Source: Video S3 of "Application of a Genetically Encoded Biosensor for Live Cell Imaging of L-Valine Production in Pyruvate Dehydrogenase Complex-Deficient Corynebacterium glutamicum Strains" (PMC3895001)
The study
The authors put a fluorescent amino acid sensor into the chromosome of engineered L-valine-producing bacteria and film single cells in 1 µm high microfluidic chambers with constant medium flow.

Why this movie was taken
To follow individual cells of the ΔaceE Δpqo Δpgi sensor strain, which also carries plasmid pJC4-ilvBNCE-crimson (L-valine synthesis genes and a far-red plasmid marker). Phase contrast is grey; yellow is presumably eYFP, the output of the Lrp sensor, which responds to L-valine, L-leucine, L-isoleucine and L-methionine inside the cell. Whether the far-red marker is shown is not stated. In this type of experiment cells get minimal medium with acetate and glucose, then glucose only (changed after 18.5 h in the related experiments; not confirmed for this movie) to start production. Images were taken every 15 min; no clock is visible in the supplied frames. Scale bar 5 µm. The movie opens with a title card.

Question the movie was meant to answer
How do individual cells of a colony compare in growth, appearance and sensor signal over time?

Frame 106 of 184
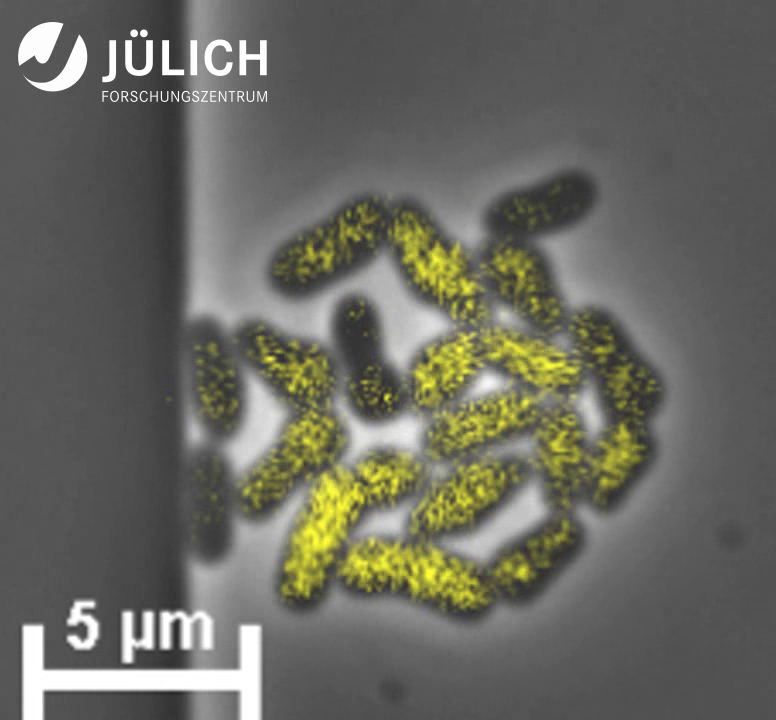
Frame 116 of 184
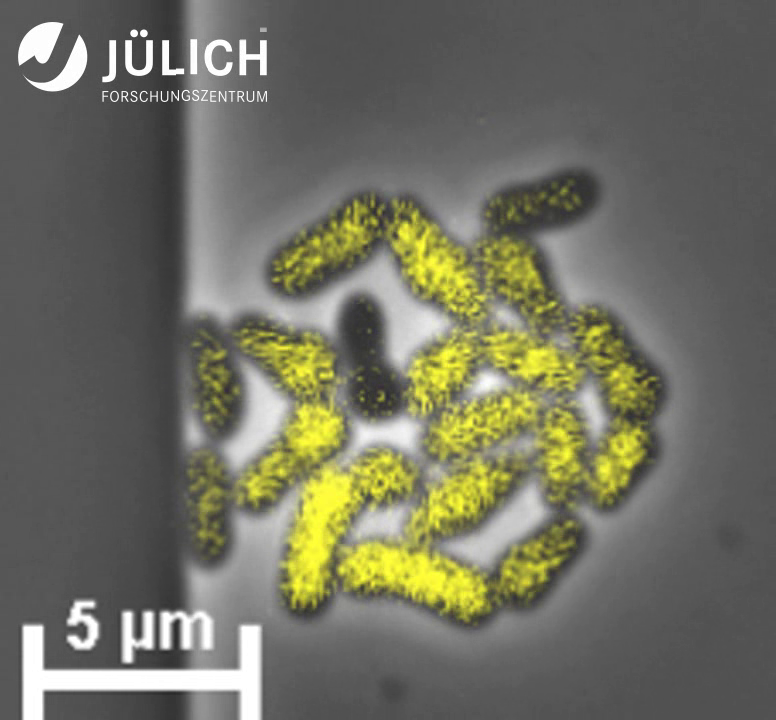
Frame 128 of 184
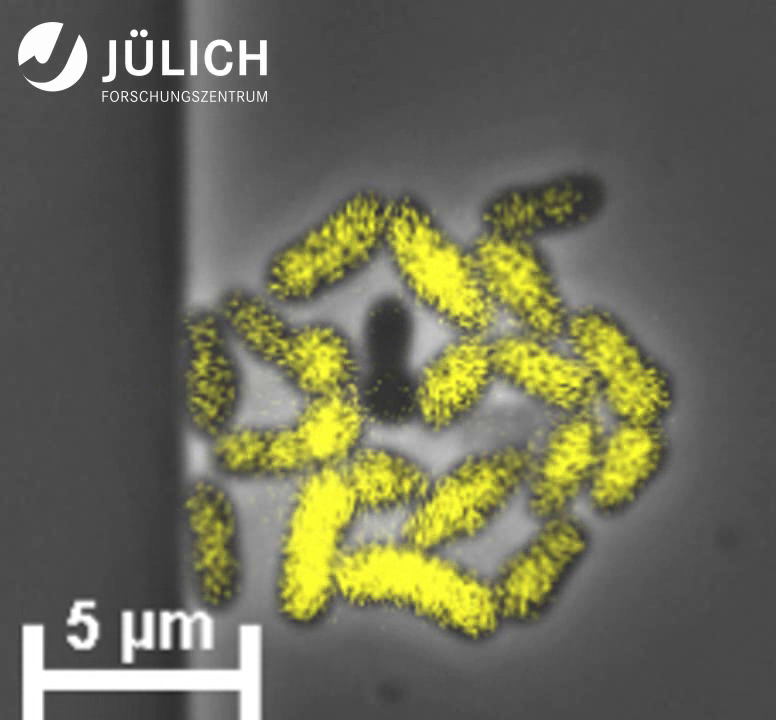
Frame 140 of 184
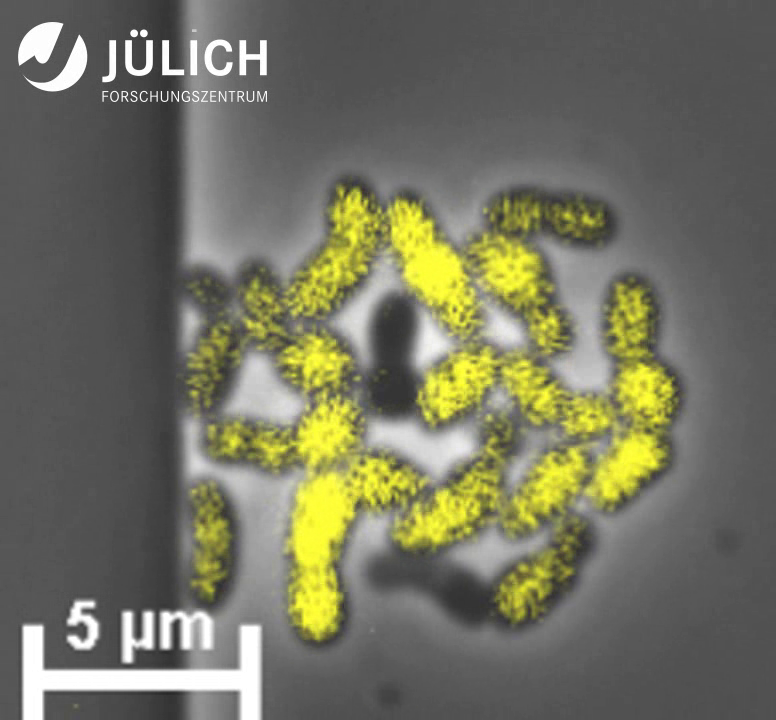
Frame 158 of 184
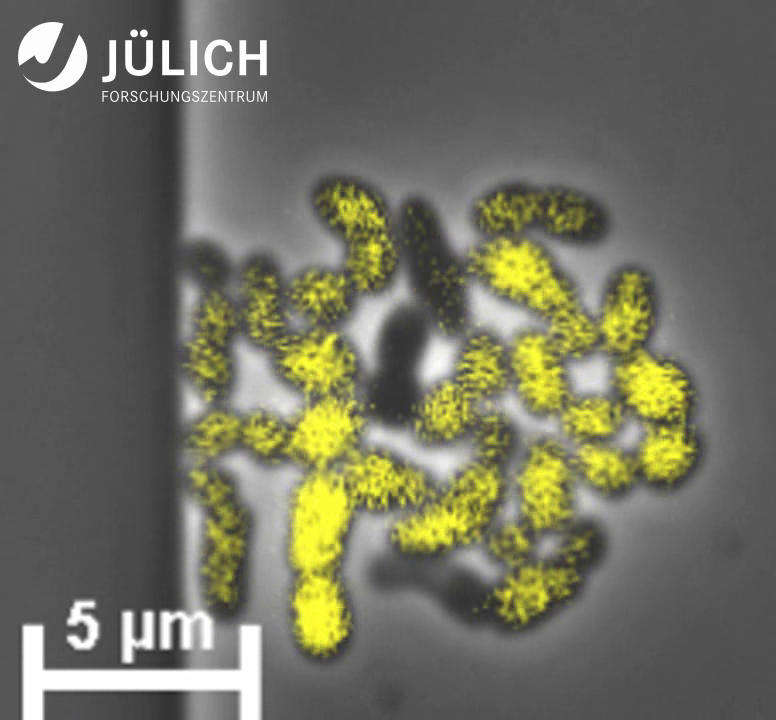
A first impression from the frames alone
One-interval loss of eYFP from a whole rod, followed by slower paling of one half. Frames: the rod is near the display ceiling at 128 and essentially dark at 131, apparently within one image. It shortens and separates from its neighbour but stays phase-dark. Its narrow half then pales while the wider half remains dense. Known: promoter shutdown or turnover of stable eYFP would not normally act this fast. Inference: a membrane breach may release soluble protein before bulk material, or collapse of the pH gradient may quench eYFP. If a septum divided the rod, both compartments failed together, which hints at a shared trigger or an incomplete septum.

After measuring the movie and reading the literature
Glowing bacterium goes dark within fifteen minutes
One brightly glowing bacterium lost all displayed glow between two pictures taken 15 minutes apart, shrank, and then one part slowly faded while the other stayed dense; the authors already show this very cell as an example of lysis.

What cannot be tested comes first: no membrane dye, second fluorophore or faster sampling exists for this cell, so its membrane breach is inferred.

One strongly induced rod goes dark between two images 15 min apart. Displayed yellow falls from 81.8 to 0.1 and does not return. The overlay is thresholded, so this means below display level. Two nearby cells also dim at that step, but right and top-right cells do not.

The cell changes physically too. By one width rule, its narrow part shrinks about 30% and its wide part about 16%; a control cell that lost yellow gradually shows about 7%, and a never-yellow cell shows no clear change. My earlier area figure overstated this. The left end retracts by roughly 0.6-0.8 um. The narrow part is paler at once, then fades further with a time constant of about 49 min; the wide part stays dense for hours.

Lysis explains this most simply: soluble reporter is lost quickly, bulkier content later and unevenly. Narrowing argues against quenching alone, but quenching may contribute. No fluorescence leaving the cell at the moment of loss was detected; the weak specks seen cannot be assigned. A septum before the loss is undecided, since yellow shows no dip until it saturates.

Three cells in this movie lose yellow after induction: this rod and a central cell in one interval, a top cell over about four. Only this rod keeps two sharply different parts; the central ghost is uneven but graded.

Among four other movies, a scale-matched detector finds one measured case, in S1 from the delta-aceE strain: yellow 58.0 to 8.3 over two images, phase dark throughout, width 15 to 13 px. My first detector missed it. S2 gave none, S4's largest hits were moving cells, and S5 was too crowded to judge.

The source paper already presents this rod in Fig. 4B-I, before and 15 min after, as a lysing cell, and its text cites Video S3 for sudden lysis. It also says that more than 95% of eYFP-negative cells failed to grow and took up propidium iodide, data not shown: a population form of the proposed test. In shocked E. coli, rapid GFP loss from cells that stay phase dark is published.

What remains is a single-cell detail, the unequal fate of two parts of one rod, with no demonstrated compartments. The observation holds; leakage is well supported but untested here; quenching is weakly supported; the finding is not new.

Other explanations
1) pH quenching with protein retained, as sole cause: about 7%; does not predict narrowing or paling, cannot be excluded as a contributor; untested. 2) Shutdown, dilution or turnover: under 2%; too fast, no division. 3) Display, focus or exposure artefact: under 2%; loss persists and most cells keep signal, though thresholding exaggerates completeness. 4) Cell washed away or replaced: about 1%; outline and contact with its right neighbour persist. 5) Trigger (prophage, wall stress, crowding): unknown, no marker, no probability claimed. 6) Unequal halves from one continuous cell with local collapse rather than two compartments: about as likely as a septum. Cell II's ghost is also uneven (144 to 119 along its axis), but graded, without a sharp step; cell IV is even over most of its length.

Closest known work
PMC3895001 (opened; source): same cell, same 15-min loss, same lysis explanation; leaves only the unequal halves undiscussed. PMC3869158 (opened at matching passages): nearest outside paper; shocked E. coli channel mutants lose GFP in 10-20 s, some stay phase dark, others become ghosts; same split of soluble reporter and bulk mass, differs in organism, imposed shock, and no compartment comparison in the passages read. PMC10865782 (opened at matching passages): lambda lysis leaves rod-shaped, less refractile ghosts; different trigger. PMC6173762 (abstract only): prophage induction in some C. glutamicum cells; only a possible trigger.

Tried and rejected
Coarse detector in other movies: no hits in S1, now shown to be a miss. Area-based shrinkage of 41% with a non-identical control: replaced by widths. Fluorescence burst into medium: not found at the loss; weak ambiguous values reported. Septum from yellow dip: none before saturation. S4 hits: moving cells by eye. S5: too crowded to judge. First script failed on import. Literature search for paired compartments with unequal remnants: no match in searches 26 and 35, which is weak evidence of absence.

